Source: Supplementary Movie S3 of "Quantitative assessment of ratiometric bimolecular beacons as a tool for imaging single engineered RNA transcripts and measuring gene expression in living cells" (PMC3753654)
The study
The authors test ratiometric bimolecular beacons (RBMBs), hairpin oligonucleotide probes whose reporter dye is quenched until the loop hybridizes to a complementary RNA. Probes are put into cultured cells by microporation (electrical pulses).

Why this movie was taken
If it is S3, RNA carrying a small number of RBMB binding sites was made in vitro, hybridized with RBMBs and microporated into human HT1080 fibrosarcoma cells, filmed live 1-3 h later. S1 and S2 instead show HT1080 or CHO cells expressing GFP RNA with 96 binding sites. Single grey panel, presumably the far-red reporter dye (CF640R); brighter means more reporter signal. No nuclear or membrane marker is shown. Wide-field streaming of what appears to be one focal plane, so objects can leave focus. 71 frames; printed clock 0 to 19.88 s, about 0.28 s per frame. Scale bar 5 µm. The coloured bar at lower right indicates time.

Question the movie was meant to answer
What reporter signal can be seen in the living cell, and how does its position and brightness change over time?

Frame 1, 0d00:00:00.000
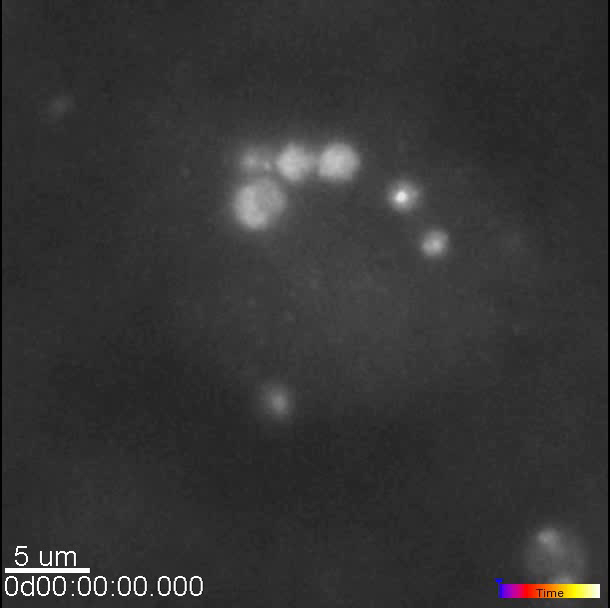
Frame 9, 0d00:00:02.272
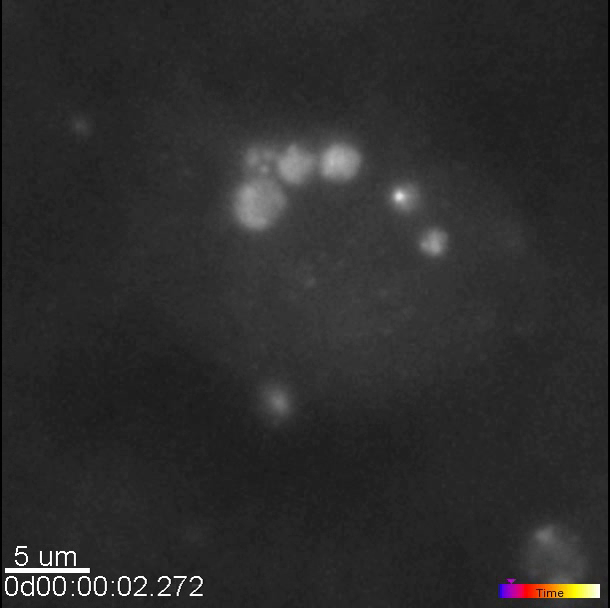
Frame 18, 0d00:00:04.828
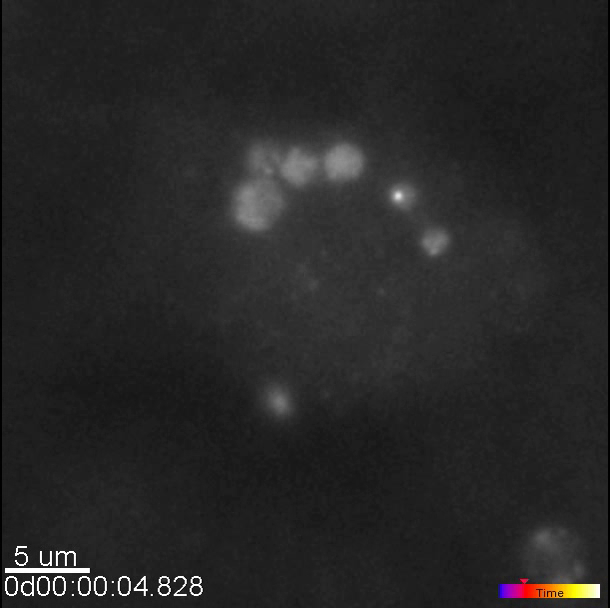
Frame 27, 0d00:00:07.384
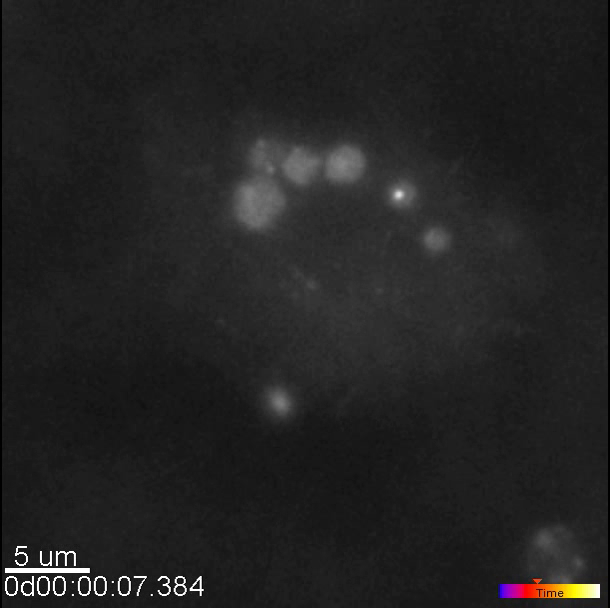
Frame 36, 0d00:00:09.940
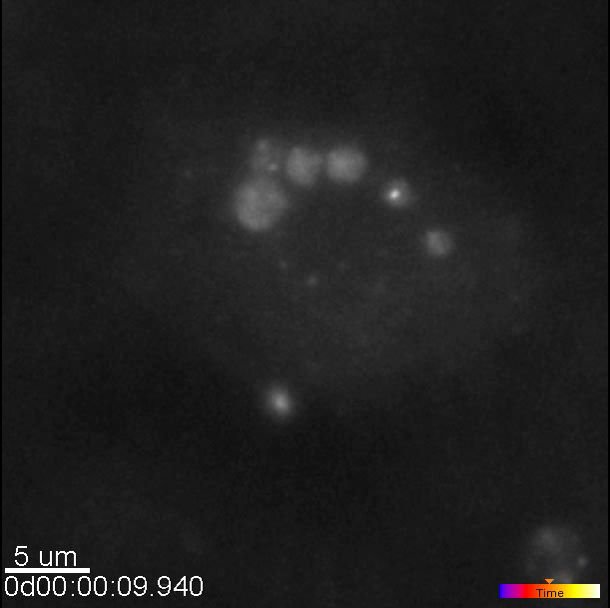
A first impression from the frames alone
One body brightens and sharpens while the others bleach; focus alone may not account for its total signal. Frames: this body goes from a broad dim blur to a compact spot, among the brightest at the end, while the large arc bodies fade steadily. The notes estimate its peak at about twofold, total signal up about a fifth, width from about 1.5 to 1.0 µm, and arc bodies down about 60%. Established: in wide-field imaging, moderate defocus spreads light but roughly conserves the total over a large enough window. Inference: if this body bleached like the others, total signal corrected for bleaching would have risen about threefold, more than refocusing should give. Either part of the early blur fell outside the measured window, or its dye bleaches much more slowly, or reporter is being dequenched there (beacon opening or degradation in an acidifying or nuclease-rich compartment). Gradual narrowing still makes refocusing a leading part of the explanation.

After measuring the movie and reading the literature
A spot sharpens into focus and barely bleaches
One fluorescent body at the edge of a cell seems to light up because its blur tightens while its total light stays level or falls slightly; what remains is that this one body, out of eight measured, bleached little in 20 seconds while the others lost about half their light or more.

The movie, S3 by elimination from frame counts, shows HT1080 cells given RNA pre-hybridized with fluorescent beacons. Eight larger bodies could be measured. Seven fade; one, at the lower cell edge, becomes compact and ends among the brightest.

What cannot be tested comes first. No reference dye, lifetime or z-stack is supplied, so why this body bleaches slowly stays unknown, and the two sister movies contain no comparable bodies.

The appearance is real. Its peak rises 2.08-fold while its width shrinks from about 1.5 x 1.3 to 1.0 x 0.9 µm. The first reader's rise in total light is not. It appears only in narrow windows (+41% at 12 pixels, +14% at 18) and is gone at 25 pixels (-1%) and 32 (-6%). I added synthetic bodies of the same changing width to the frames. Constant sources were read as 1.63-1.71 at 12 pixels and 1.04-1.16 at 25, so the real body, at 1.41 and 0.99, has if anything lost a little light. The same control clearly separates a 50% rise or a fall to 0.45. The reader's own refutation condition is met.

Refocusing is the natural reading. Fine detail also rose in all seven body regions tested, including this one, which suggests field drift; but the cell interior did not sharpen and noise contributes. Movement of this body alone, or real shrinkage, is not excluded.

A smaller part of the reader's argument survives. The five tracked bodies ended at 0.39-0.54. Two others measured in boxes ended at 0.42 and 0.52, and a faint top-left blob vanished. Focus does not readily explain such a gap in summed light, and display exponents from 0.5 to 2 did not remove it, although exponents below one would turn the level total into a modest rise. Were its dye bleaching like theirs, the corrected increase would be about two-fold, not three-fold. That premise is untested: a dense aggregate or different chemical surroundings could simply bleach more slowly. I make no wider claim. Small puncta gave mixed results, and the compact core of the upper-right body lost summed light.

The paper notes focus loss and stronger photobleaching in S3. Figure 6D has bright spots at a cell edge, without comment. The nearest opened paper, PMC3893274, reports bleaching and focus loss of transcripts with the same probes. Limited searches found nothing closer.

Verdict: the brightening is most likely a focus effect; slow bleaching of 1 of 8 bodies is a small, unexplained remainder.

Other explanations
1) Active dequenching, beacon opening or degradation during the movie: about 8%. For: if its dye bleached like the others, the corrected rise would be about 2-fold. Against: no absolute rise; wide-window total matches or lies below a constant injected source. Equal bleaching is an untested premise. 2) Bleaching relieves self-quenching in a dense body: about 20%. For: near-flat curve. Against: no hump clearly above noise, no density or lifetime data. 3) Early blur missed by the window: about 3% as full explanation. Larger windows lower the ratio, and injection recovers constancy to within about 16% at 25-32 px. 4) Display nonlinearity: 10-15% as contributor. Exponents 0.5-2 keep the lower body (0.63-1.26) above the others (0.17-0.70), but exponents below 1 make its total rise (1.10 at 0.7, 1.26 at 0.5). 5) Real shrinkage: 5-10%. 6) New material or uneven light: about 5%; no merging object seen. Rivals overlap; the figures are judgement.

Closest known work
Nearest opened: PMC3893274 (keyword passages): same group's RBMBs in wide-field; bleaching over about 42 s and transcripts leaving the focal plane. Same: probe, optics, bleaching and focus loss. Differs: 96-repeat transcripts, no large body. PMC3753654 (source, opened): same movie, general statements only. PMC7895399 (opened): self-quenching of concentrated dyes in solution; relevant only to rival 2, no cells; the passages returned do not discuss bleaching. PMC11368818 (listing only): wide-field projection and diffraction artefacts. Left as new: only that 1 of 8 bodies in one movie bleached slowly, which I do not regard as a finding of biology.

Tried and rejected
Total rise: a narrow-window effect, reproduced by injecting constant sources. Missed early skirt: profiles to 120 px; equal totals within 24 px, but sums at 60-80 px are background-sensitive and inconsistent. Saturation and splices: none found. Display exponent: changes sizes, not ordering. Contrast divided by mean grey as proof of field-wide focus drift: dropped, because falling haze inflates it; the haze-independent ratio is mixed. General rule that small puncta do not bleach: rejected. A few hand-picked ones hold, 5 persistent forward tracks had median 1.22 and 7 backward tracks 1.03, but all 19 forward tracks had 0.51, including lost ones. Upper-right compact core: its fitted volume fell 9,910 to 6,727 although its amplitude rose 85 to 105, so it is not a second non-bleaching body. Sister movies: 6 of 382 and 8 of 103 spot tracks rose above 1.5-fold, small spots not like this body; cause not tested.

